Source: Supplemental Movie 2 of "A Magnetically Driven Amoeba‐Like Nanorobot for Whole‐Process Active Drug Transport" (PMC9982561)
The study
The authors make soft, drug-carrying nanoparticles ("amNRs", about 185 nm) with a polyphosphoester core that holds ferrimagnetic nanocubes, and test how they are transported in tumour-bearing mice with or without a guiding magnetic field from a small NdFeB cylindrical magnet.

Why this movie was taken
It is part of the real-time intravital imaging of nanoparticle distribution. A living, anaesthetised mouse carries a dorsal skin fold window chamber with an MDA-MB-231 (human breast cancer) tumour. Nanoparticles labelled with the dye DiD (red) were injected into the tail vein about 1 h before imaging. Red is the only channel; vessels and cells have no separate label. Two movies go with this experiment; this one is probably the condition with the magnet applied to the tumour, but its caption does not say so. Single panel, spinning-disk confocal. The printed clock (h:mm:ss) runs from 0:00:00 to 1:00:01 over 422 frames; what time zero refers to is not stated. Scale bar 100 µm.

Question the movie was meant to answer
Where is the nanoparticle signal in the tissue, and does its distribution change over the hour?

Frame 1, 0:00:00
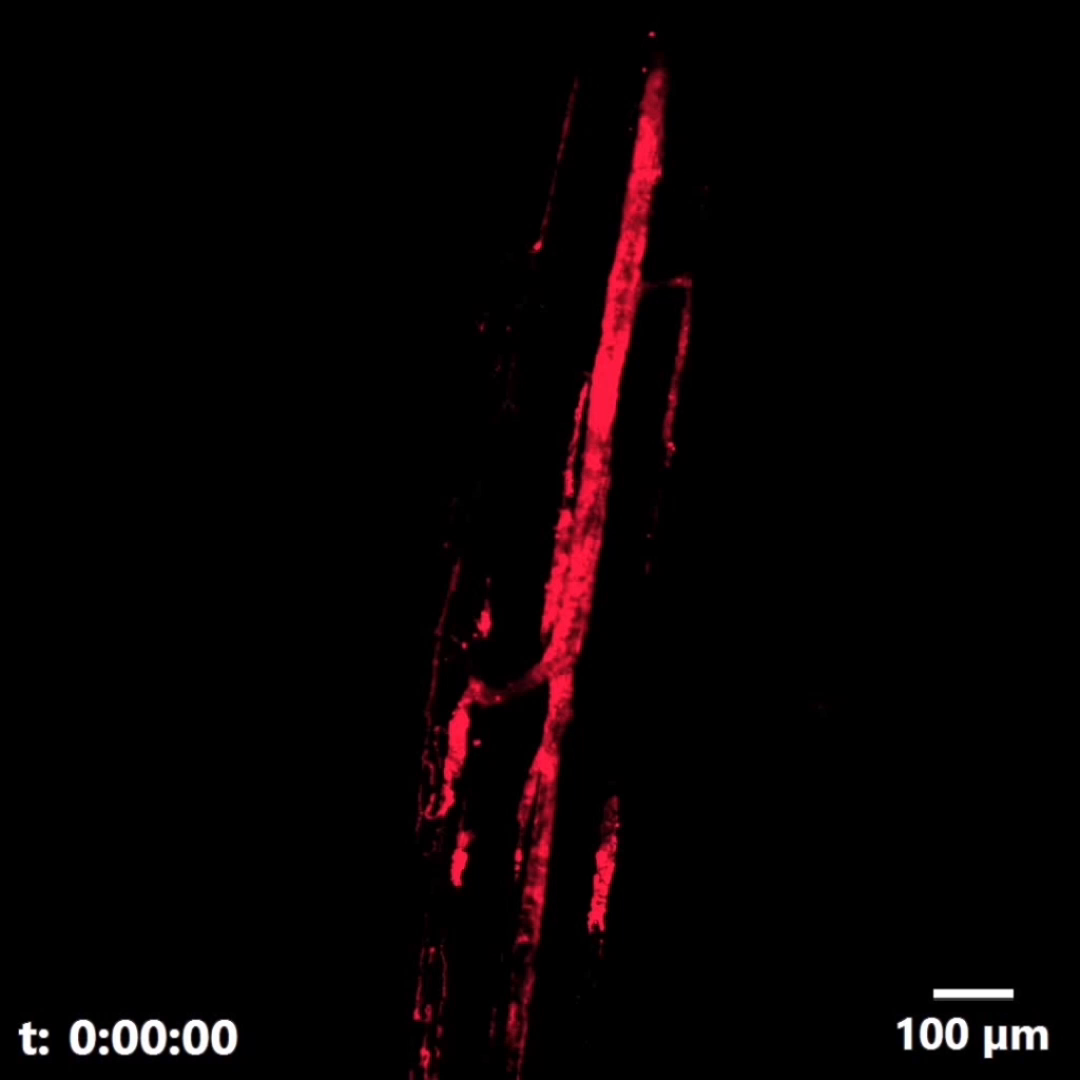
The nanoparticles are still mostly in the blood at the start of the movie, about an hour after injection if the clock begins with imaging. DiD signal fills a vessel roughly 40 µm wide, a branch joining it, and several finer, nearly parallel channels, while the tissue between them is dark. The vessels have no label of their own, so the particles act as the plasma tracer and reveal only perfused, in-focus segments; broken stretches may leave the optical plane or carry little flow. Dark mottling inside the large vessel probably reflects blood cells displacing labelled plasma. The width suggests a venule or arteriole, but one frame cannot show flow direction. The long parallel capillaries resemble those of skin-fold muscle, so this may be host tissue at the tumour rather than its core.

Particles of about 185 nm normally cross intact endothelium poorly. In many tumours, gaps between endothelial cells or transcytosis let some through, while liver and spleen macrophages clear the rest. A magnet could pull the ferrimagnetic cubes toward the wall and into tissue, against the drag of flow. The test is whether signal leaves the lumen over the hour. A few bright specks beside the branches could be particles in phagocytes, on walls or in capillary cross-sections; darkness elsewhere means only below detection.

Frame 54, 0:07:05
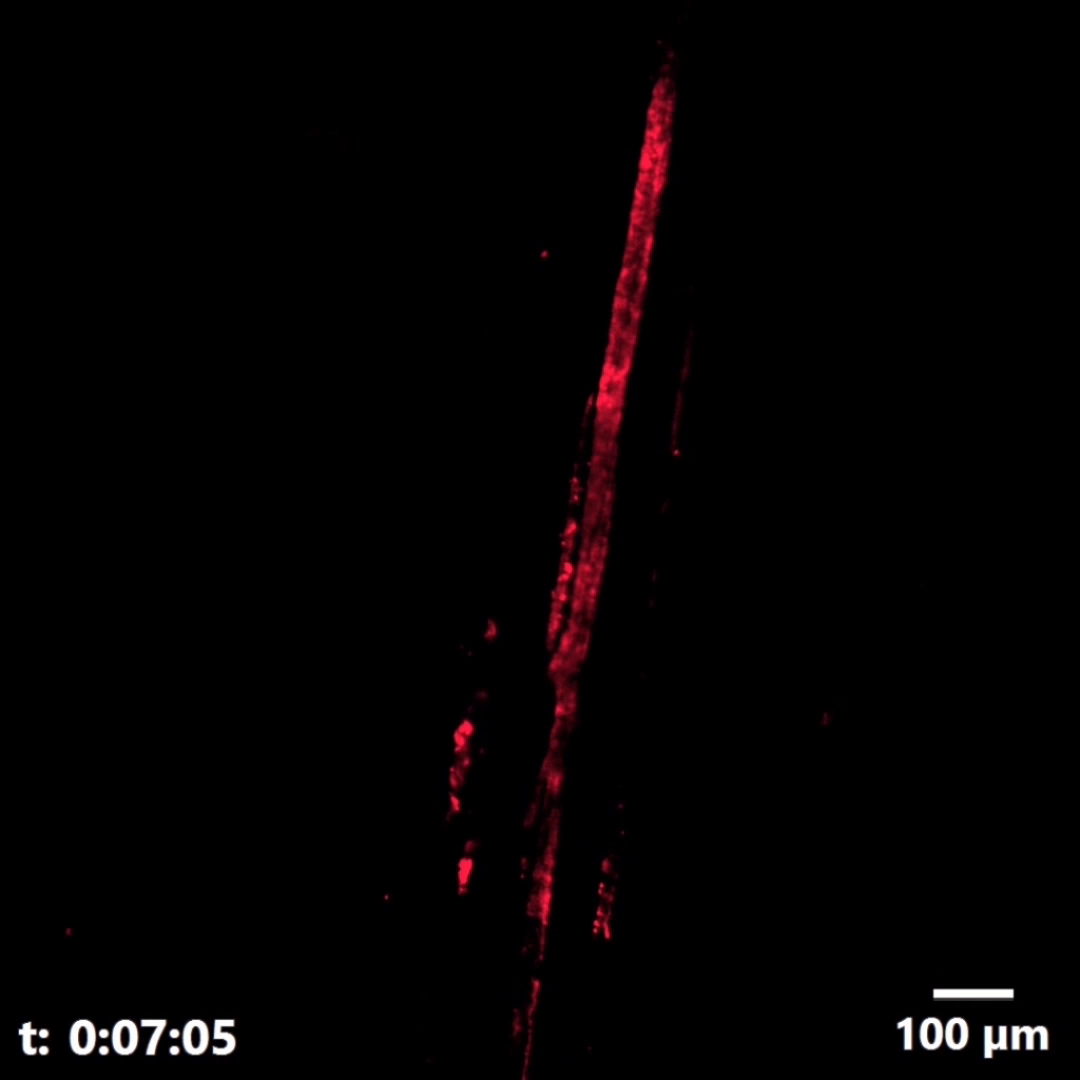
The vessels lose nanoparticle signal over these seven minutes, and no spread into the tissue is detectable. The finest capillaries and the connecting branch fade first, but the loss is not one-way: at 4:43 branch, fine capillaries and clumps all return almost to their starting brightness for a single frame, then fade again eight seconds later. The large vessel dims along its lower part first and along its upper part mostly after five minutes, yet keeps sharp borders with no halo of leaked particles.

Plasma clearance by liver and spleen would lower all perfused vessels together and could not reverse within seconds. A vessel bed that moves in and out of the focal plane, with breathing or slow drift, explains most of the fading. Bleaching, clearance or reduced flow could add to the slower trend.

What remains beside the large vessel is increasingly granular. Clumps there and in the side segments outlast the smoother signal, and one speck persists after its capillary disappears. These are probably particles retained on the wall, in slow-flowing blood or inside endothelial cells or phagocytes, rather than freely circulating. Their persistence does not show extravasation or a magnetic pull.

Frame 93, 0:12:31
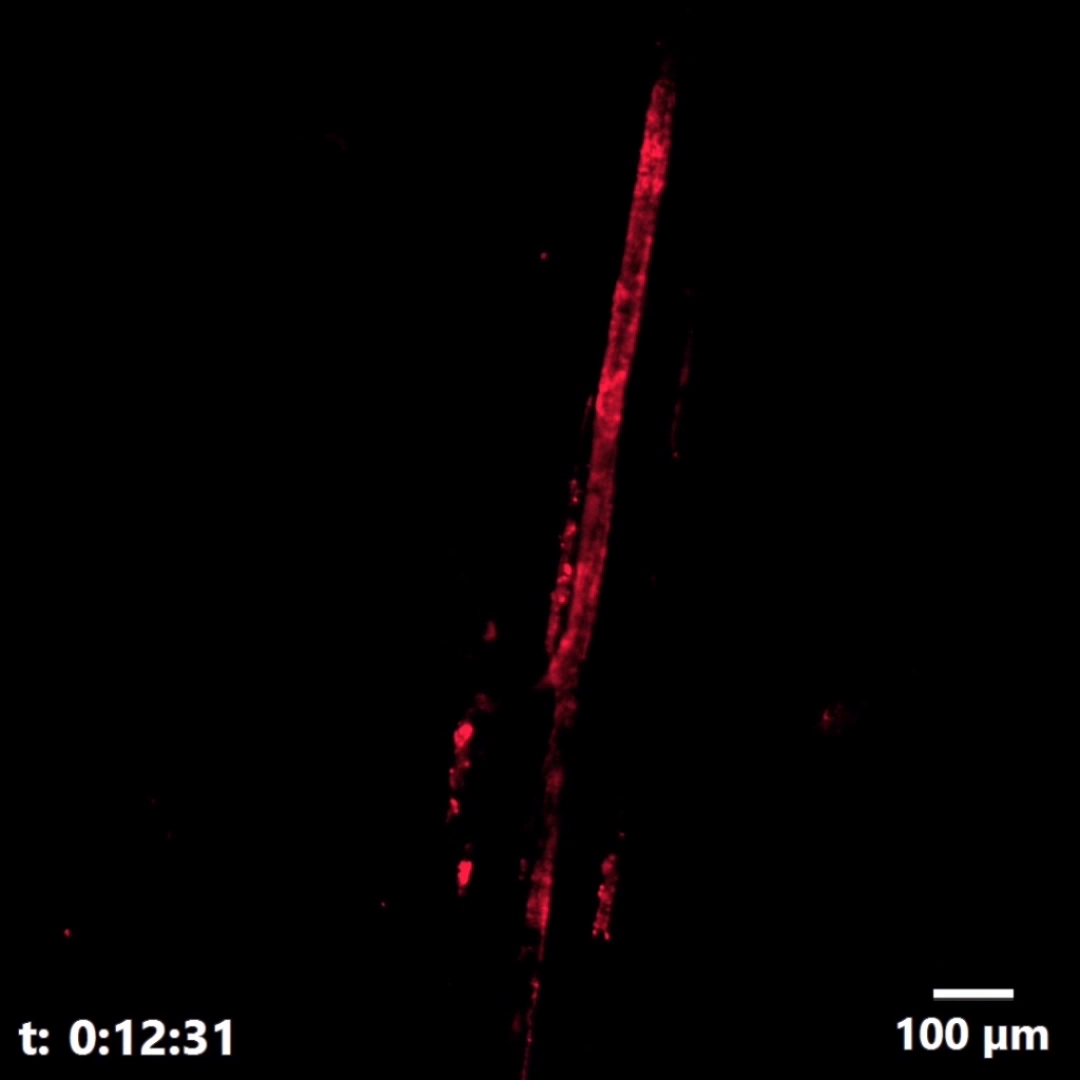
The nanoparticles remain largely confined to vessels, and the tissue around the large vessel stays dark, so there is still no detectable extravasation. Overall brightness wavers: near 9:43 the large vessel, its side segments and a faint neighbouring capillary all brighten together, then dim again within about a minute. Clearance or bleaching could not reverse this way, so small shifts in focal plane probably cause it. That weakens any reading of the earlier fading as simple particle loss. The narrow stretch below the junction ends dimmer, which could be focus or reduced flow.

The clumps beside the large vessel and in the side segments hold their positions for over five minutes. Flowing plasma would carry particles away in seconds, so these are held on walls, inside cells or in stagnant blood. The mottling in the large vessel changes, consistent with blood still moving. An isolated speck well away from it becomes a faint, patchy spot, perhaps a vessel or phagocyte entering focus.

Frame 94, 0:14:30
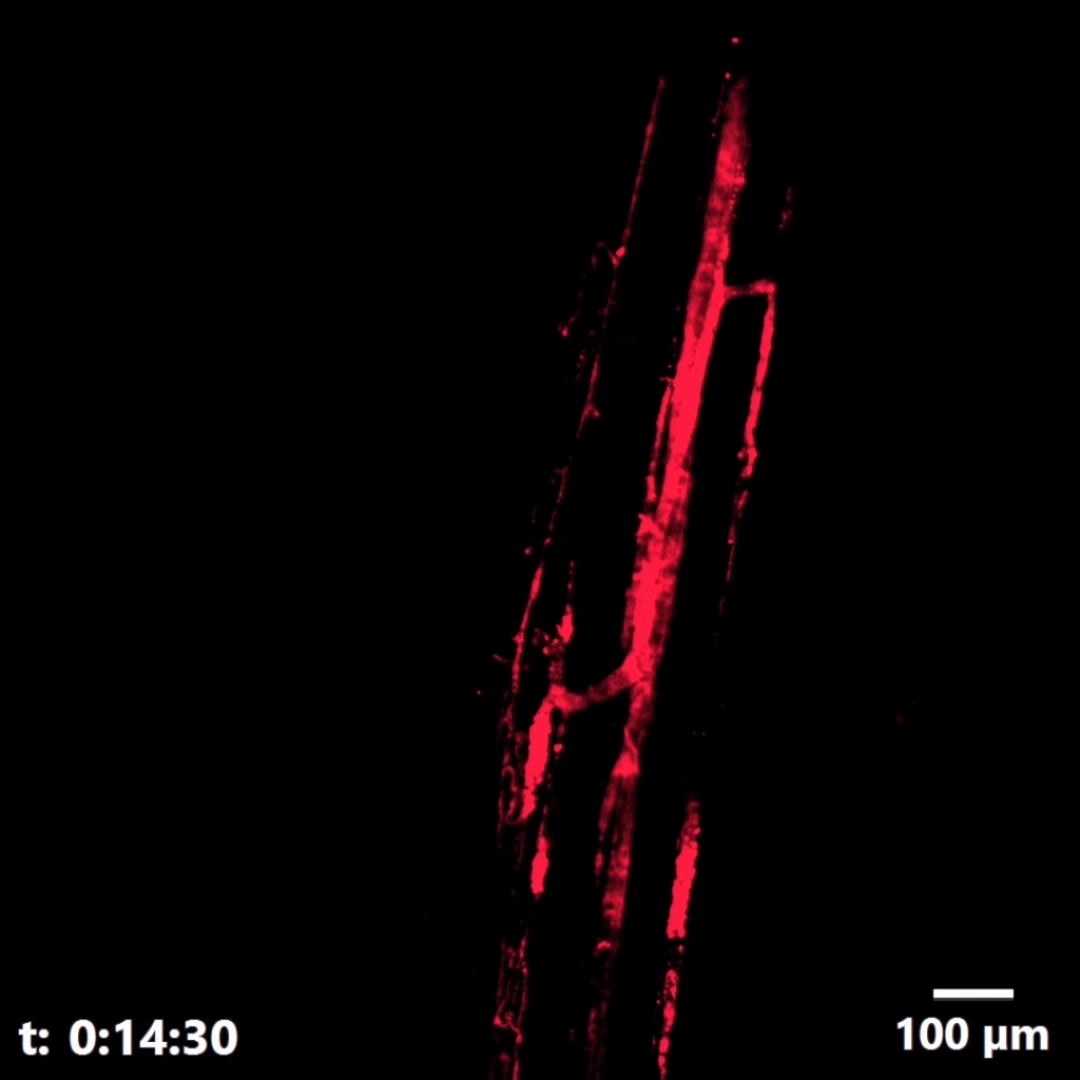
The vessels did not refill with nanoparticles; a different depth of the same bed has most likely come into focus. No image was recorded for two minutes, and across that gap the large vessel, its retained clumps and the side segments move together by nearly 100 µm to one side with their spacing kept, so the tissue or stage moved as a unit and focus changed with it. The connecting branch and finer capillaries are bright again, so their earlier fading was largely focal drift rather than clearance or stopped flow.

This plane shows the circuit better: a short cross-link joins the large vessel to a parallel capillary, and the old branch joins the segment holding the clumps; flow direction cannot be told. Particles still fill these channels, and the tissue between them stays dark, so no broad leakage is detectable. Along the long thin vessel opposite, signal forms paired lines and small loops, probably particles on or in the walls of poorly filled channels, or in perivascular cells. Brightness cannot be compared across this jump, so it is not evidence of magnetic accumulation.

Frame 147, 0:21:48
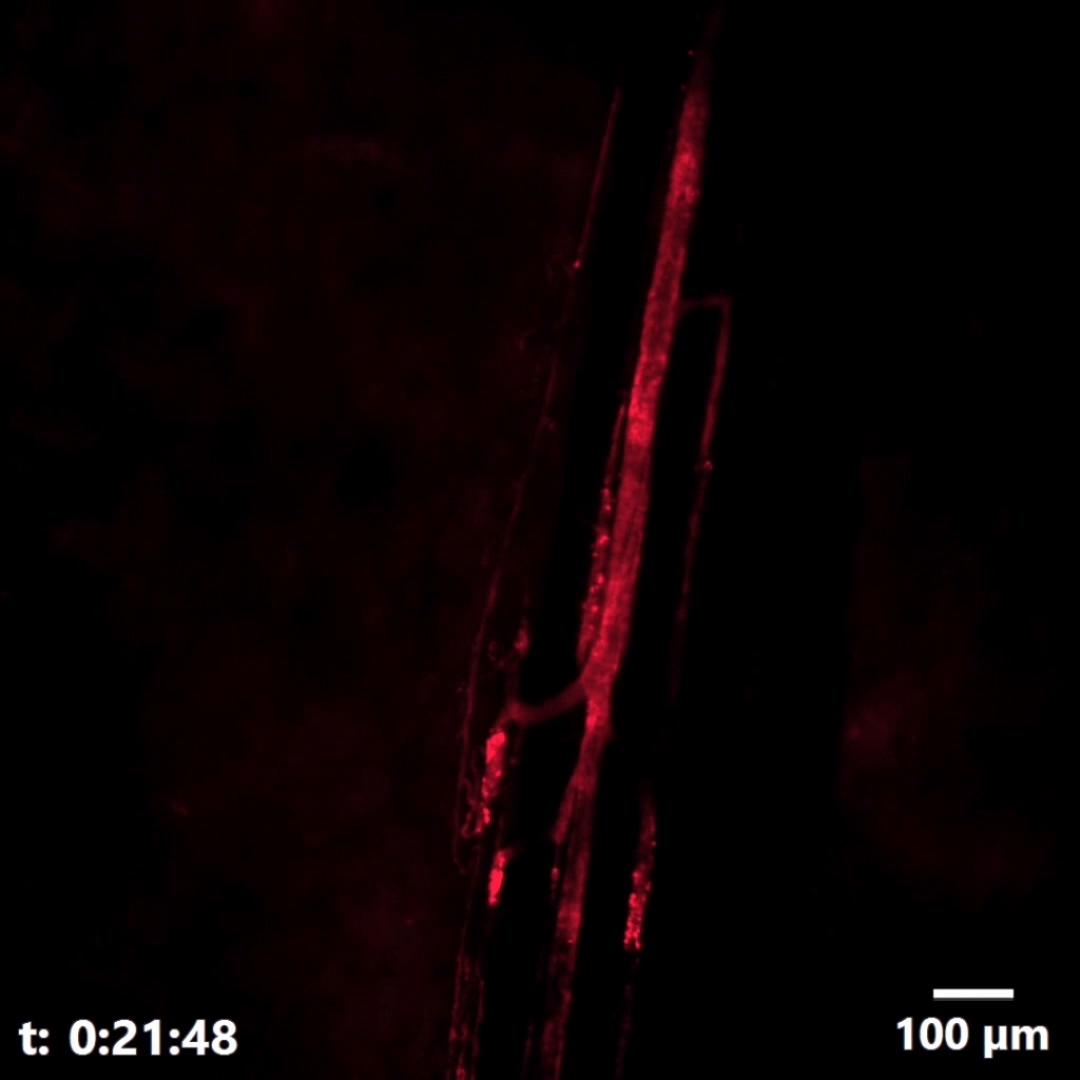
The nanoparticles still outline the vessels, but a weak, diffuse signal now appears in the surrounding tissue. On one side it widens around the faint spot already present since the first minutes; on the other it emerges from about 18 to 19 minutes as a mottled patchwork, and by 21:48 it covers a broad area beyond the thin vessel. The patches grow outward from their own brightest points. Because the display clips very weak light to black, a gradual rise everywhere would look just like this, so the widening does not show particles spreading and the true start may be earlier.

This could be early extravasation, but particles leaking from the large vessel should be densest at its wall, and its flanks remain dark. Leakage from other vessels, tissue entering focus, raised background and autofluorescence all remain possible.

The bright plane of 14:30 is lost almost at once: capillaries, branch and cross-link fade within about 25 seconds, then gradually reappear in the same layout from about 18 minutes. Focus is therefore still moving while these channels keep their particles. Beside the large vessel and in the side segments, bright grains keep their relative positions, supporting retention on walls, in cells or in stagnant blood. None of this isolates a magnetic effect.

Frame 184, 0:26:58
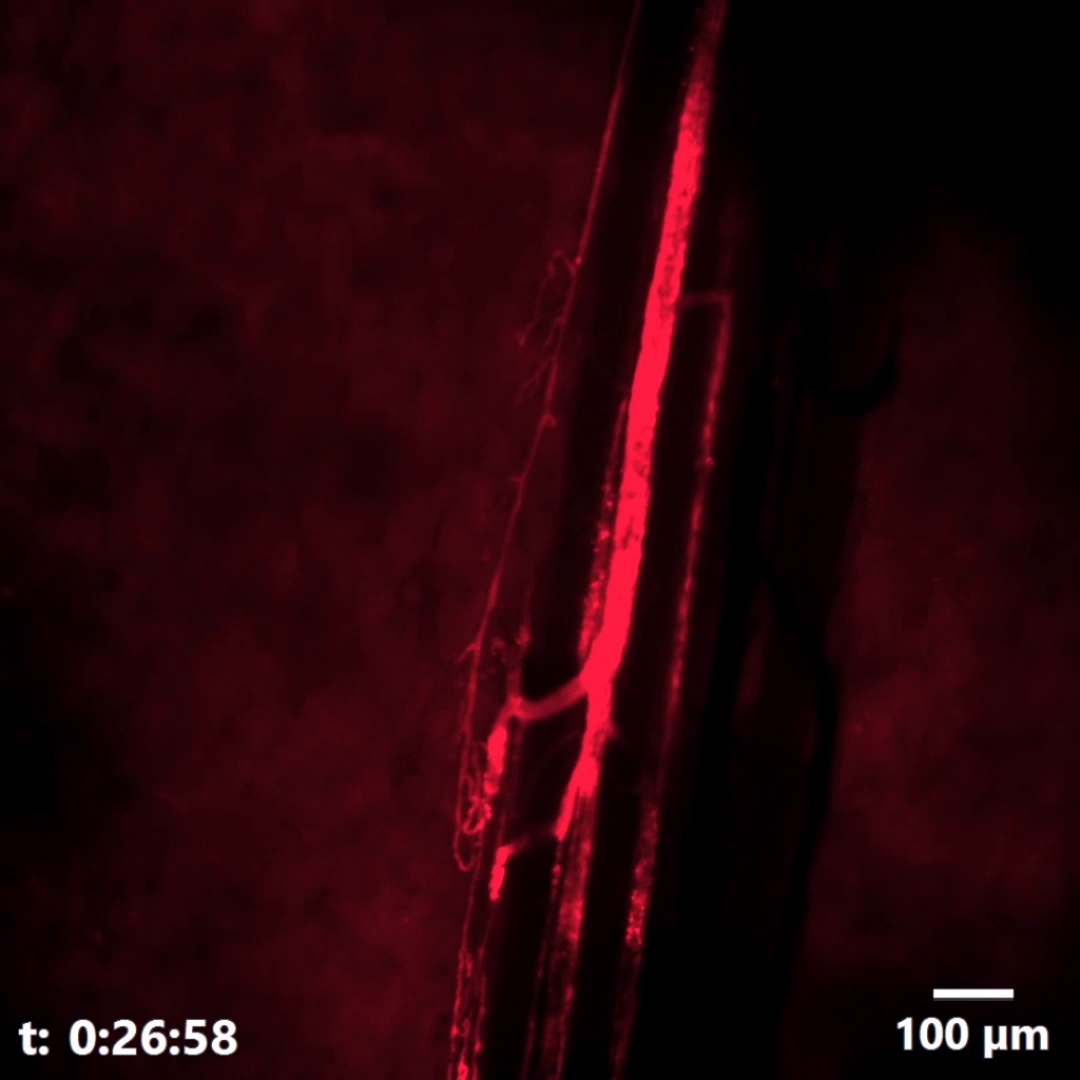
The large vessel shows much more nanoparticle signal, and the surrounding tissue haze strengthens too, but the two are not joined by a visible leak. From about 24 minutes the lumen brightens, first most strongly near the branch junction, then along most of its length until the display saturates. The branch and cross-link also fill in. Small dark spots still interrupt the lumen, probably blood cells displacing labelled plasma.

The retained grains do not all follow: those beside the large vessel and in the lower parallel capillary stay put but lose sharpness, while the clumps in the opposite side segments brighten and the thin vessel and its loops sharpen. Such mixed changes favour another shift in depth for the vessels, though plasma enrichment, slower flow or magnetic retention cannot be excluded.

The haze rises smoothly on both sides while the vessels jump from frame to frame, so it is less sensitive to focus than they are. It stops at a darker band around the vessel bundle, perhaps muscle or a connective sheath. It could include particles leaked from other vessels, but out-of-focus signal or background would also make the silhouettes now visible against it.

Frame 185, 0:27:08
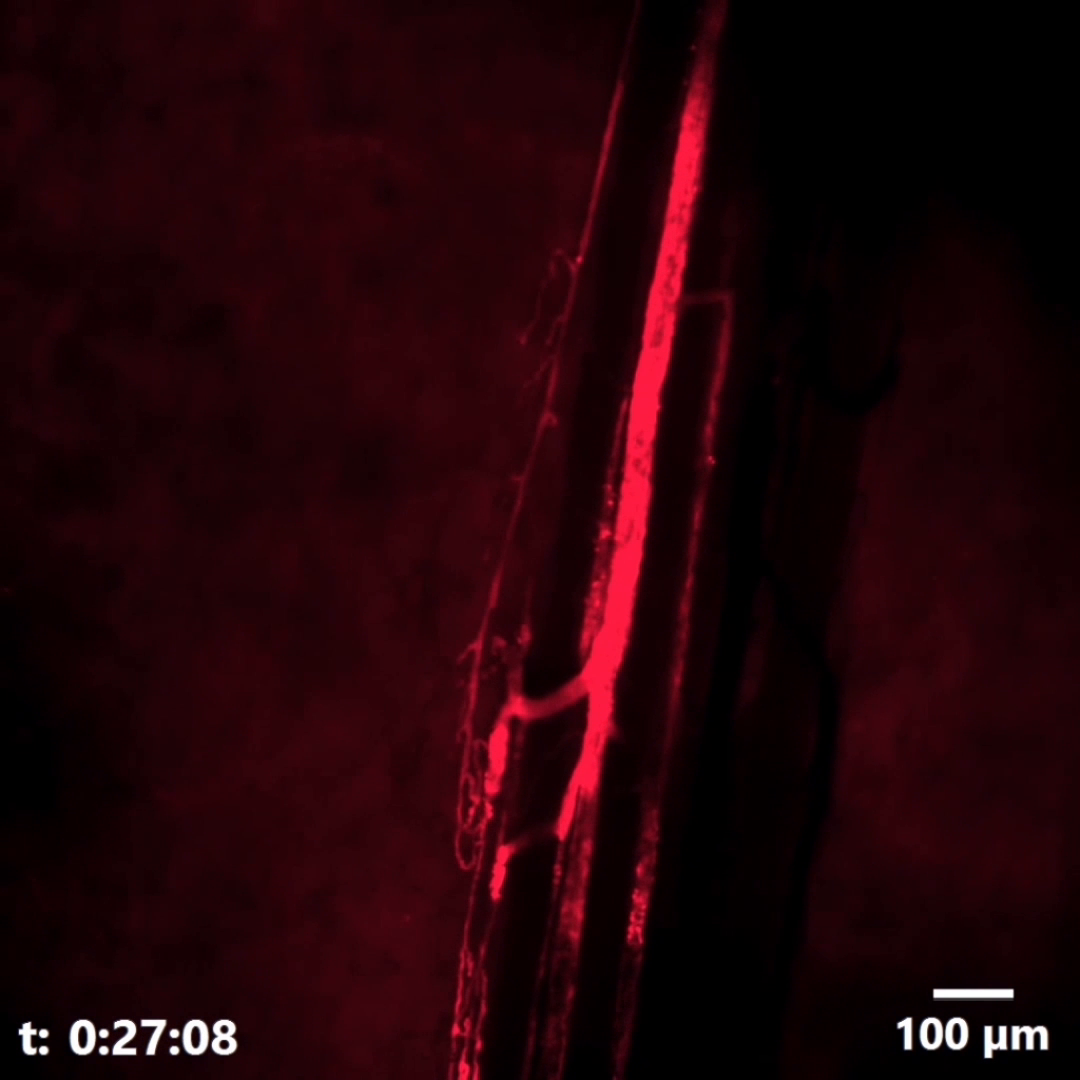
The nanoparticles do not visibly redistribute in these ten seconds, but the tissue haze weakens on both sides at once while the vessel layout stays the same. Particles of this size diffuse only about 10 µm in that time even in water, and less in matrix, so leaked particles could not clear from such a broad area this fast. At least part of the haze is therefore probably out-of-focus light or background that varies with depth, which weakens the case for extravasation. A smaller leaked fraction could still lie beneath it.

The large vessel, branch and side segments remain strongly filled, though display saturation would hide modest dimming in the brightest parts. The dark spots in the upper lumen rearrange, consistent with blood cells still moving through labelled plasma. The grains beside the vessel and in the parallel capillary hold their places, again fitting retention. No wall leak or magnet-driven shift is detectable.

